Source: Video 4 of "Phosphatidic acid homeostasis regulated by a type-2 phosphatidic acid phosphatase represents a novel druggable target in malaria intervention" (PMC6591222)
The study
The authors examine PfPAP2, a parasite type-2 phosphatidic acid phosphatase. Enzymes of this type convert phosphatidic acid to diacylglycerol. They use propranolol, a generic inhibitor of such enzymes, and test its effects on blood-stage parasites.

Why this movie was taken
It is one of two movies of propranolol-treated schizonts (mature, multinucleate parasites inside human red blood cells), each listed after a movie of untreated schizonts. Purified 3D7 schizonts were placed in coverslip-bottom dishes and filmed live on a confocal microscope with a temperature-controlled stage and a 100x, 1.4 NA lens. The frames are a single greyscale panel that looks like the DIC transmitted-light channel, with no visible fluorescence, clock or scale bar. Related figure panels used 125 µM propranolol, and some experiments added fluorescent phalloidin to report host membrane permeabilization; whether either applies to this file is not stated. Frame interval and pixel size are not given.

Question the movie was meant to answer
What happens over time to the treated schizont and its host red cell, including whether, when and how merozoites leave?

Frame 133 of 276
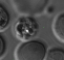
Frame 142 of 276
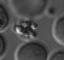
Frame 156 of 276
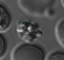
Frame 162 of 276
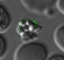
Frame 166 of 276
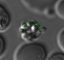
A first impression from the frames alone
Label accumulates slowly, well after the host looks leaky. Seen: the rim loses contrast at frame 133, yet only scattered label is present by about frame 150, arcs form around frames 159-162, and labelling broadens until about frames 200-208; intact neighbours stay clear. Established: phalloidin is much smaller than hemoglobin and binds short actin filaments of the red cell skeleton. Inference: if it is phalloidin, entry should not lag hemoglobin loss, so the slow rise may report gradual exposure of actin sites as the skeleton is dismantled. Slow binding, low dye concentration or a brief, resealing first pore are alternatives.

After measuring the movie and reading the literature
Phalloidin brightens slowly around one opening schizont
In the one drug-treated infected red cell available, a fluorescent actin dye builds up gradually after the parasites suddenly become visible and before the cell opens, but the cause of the delay is untested and a brightness cut-off in the movie could create it.

The deciding tests cannot be run here: dye binding in permeabilized uninfected cells, an inert tracer in the same cell, and hemoglobin measured alongside. What follows rests on 1 of 1 treated schizonts; the single untreated schizont never opens or labels, so it controls for background only.

What is seen is clear. At frames 132-133 the host rim fades and merozoites become sharply visible. Green label does not appear then. It is measurably above noise from about frame 143, passes 10% of its maximum at 158 and half at 181, and is highest around 199-208. The envelope then opens and the label is lost by 213. The label spreads from the top into an arc and reaches the lower side just before opening. The first reader's observation is confirmed.

The dye is Alexa 488 phalloidin, and Fig. 4a shows this very cell. Its panels contain the unlabelled stage and the growing ring, but no delay is discussed in the passages read or plotted in Fig. 4. Printed times do not follow the frame spacing, so I do not convert the lag into seconds.

The interpretation, progressive exposure of actin, is not supported. Frame 133 resembles the DIC sign of vacuole rupture described elsewhere; hemoglobin loss was not measured. The movie's green channel is exactly zero in over 99% of pixels before strong labelling, so early weak binding could be invisible. Linear uptake from frame 133 with a brightness threshold imitates the observed curve to within 0.042 at best, and within 0.07 in 4 of 16 settings.

Several results speak against that reading. None of 32 saturating settings came within 0.12, so simple first-order binding on 30- or 60-frame scales fails. The threshold is fitted. A lagged line strongly beats unlagged models in the raw data, and even the brightest pixels stay at noise until about frame 147. The figure's green panel at the frame-133 match is also black. A true delay is therefore open, most simply because host poration follows vacuole rupture, an order already stated in print. Drift at 155-158 and late folding may add to the signal.

The nearest opened paper, PMC5500368, reports phalloidin labelling always coincident with vacuole rupture, in E64-treated cells. What remains new is one rise curve with an apparent lag. My judgement: a real observation, partly displayed in the source figure, with its cause untested and low interest until a binding control exists.

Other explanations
(a) True delay: host membrane porated only around frames 143-155, after vacuole rupture, including a brief resealing first pore (about 20%). For: raw lag fit and noise-level brightest pixels; PMC11731718 states vacuole rupture, then host membrane poration. Against: rim lost at 133; PMC5500368 found labelling always coincident with the DIC change; clipping can mimic the lag. Needed test: inert tracer in the same cell; cannot be run.
(b) Progressive exposure of actin as the skeleton is dismantled, the first reader's reading (about 10%). For: label increases in extent and brightness until opening. Against: nothing here isolates exposure from entry or binding; phalloidin also labels porated cells whose rupture is blocked by E64, though those passages do not say how intact the skeleton is. Needed test: binding in permeabilized uninfected cells and protease-blocked cells; cannot be run.
(c) Drift, focal plane or envelope contraction and folding brings label into view (about 10%). For: field shift at 155-158, bright fold at 204-208. Against: neighbour sharpness flat, specks precede the shift and the rise lasts about 50 frames more. Height of the envelope itself was not measurable in this single plane.

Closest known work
Nearest: PMC5500368 (passages opened). Same: Alexa 488 phalloidin labelling of porated schizonts and the same DIC change. Differs: E64 present, no propranolol, labelling always coincident with vacuole rupture. What is left as new is only a per-cell rise curve with an apparent lag in one treated cell.
PMC10325081 (opened): phalloidin accumulates round the red cell before egress; no lag analysis in the passages read.
PMC5612957 (opened): phalloidin enters at perforation before egress; population scoring.
PMC11731718 (opened): states vacuole rupture, then host membrane poration, then opening.
PMC3564835 (opened): phalloidin as actin label; proposes permeation lowers hemoglobin.
PMC13183284 and PMC4608996 (opened): searched for phalloidin, no kinetics found.
PMC5380091 (Hale 2017) is not in the open collection: unread lead. No phalloidin rate constant was found.

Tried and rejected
Duplicate frames: none. Focus jump at onset: neighbour sharpness flat. DIC bleed-through: surroundings with DIC structure stay blank. Unlagged exponential: poor fit, also with the thresholds tried. Top-10-pixel extrapolation as an onset: rejected, it contradicts the noise-level values at 137-146. Conversion to seconds: printed times disagree with frame spacing. Untreated movie as a binding control: cannot serve, the cell never opens. Object centroid tracking: unstable, unused. Guessed movie names MOESM3 and MOESM4: not in the list.

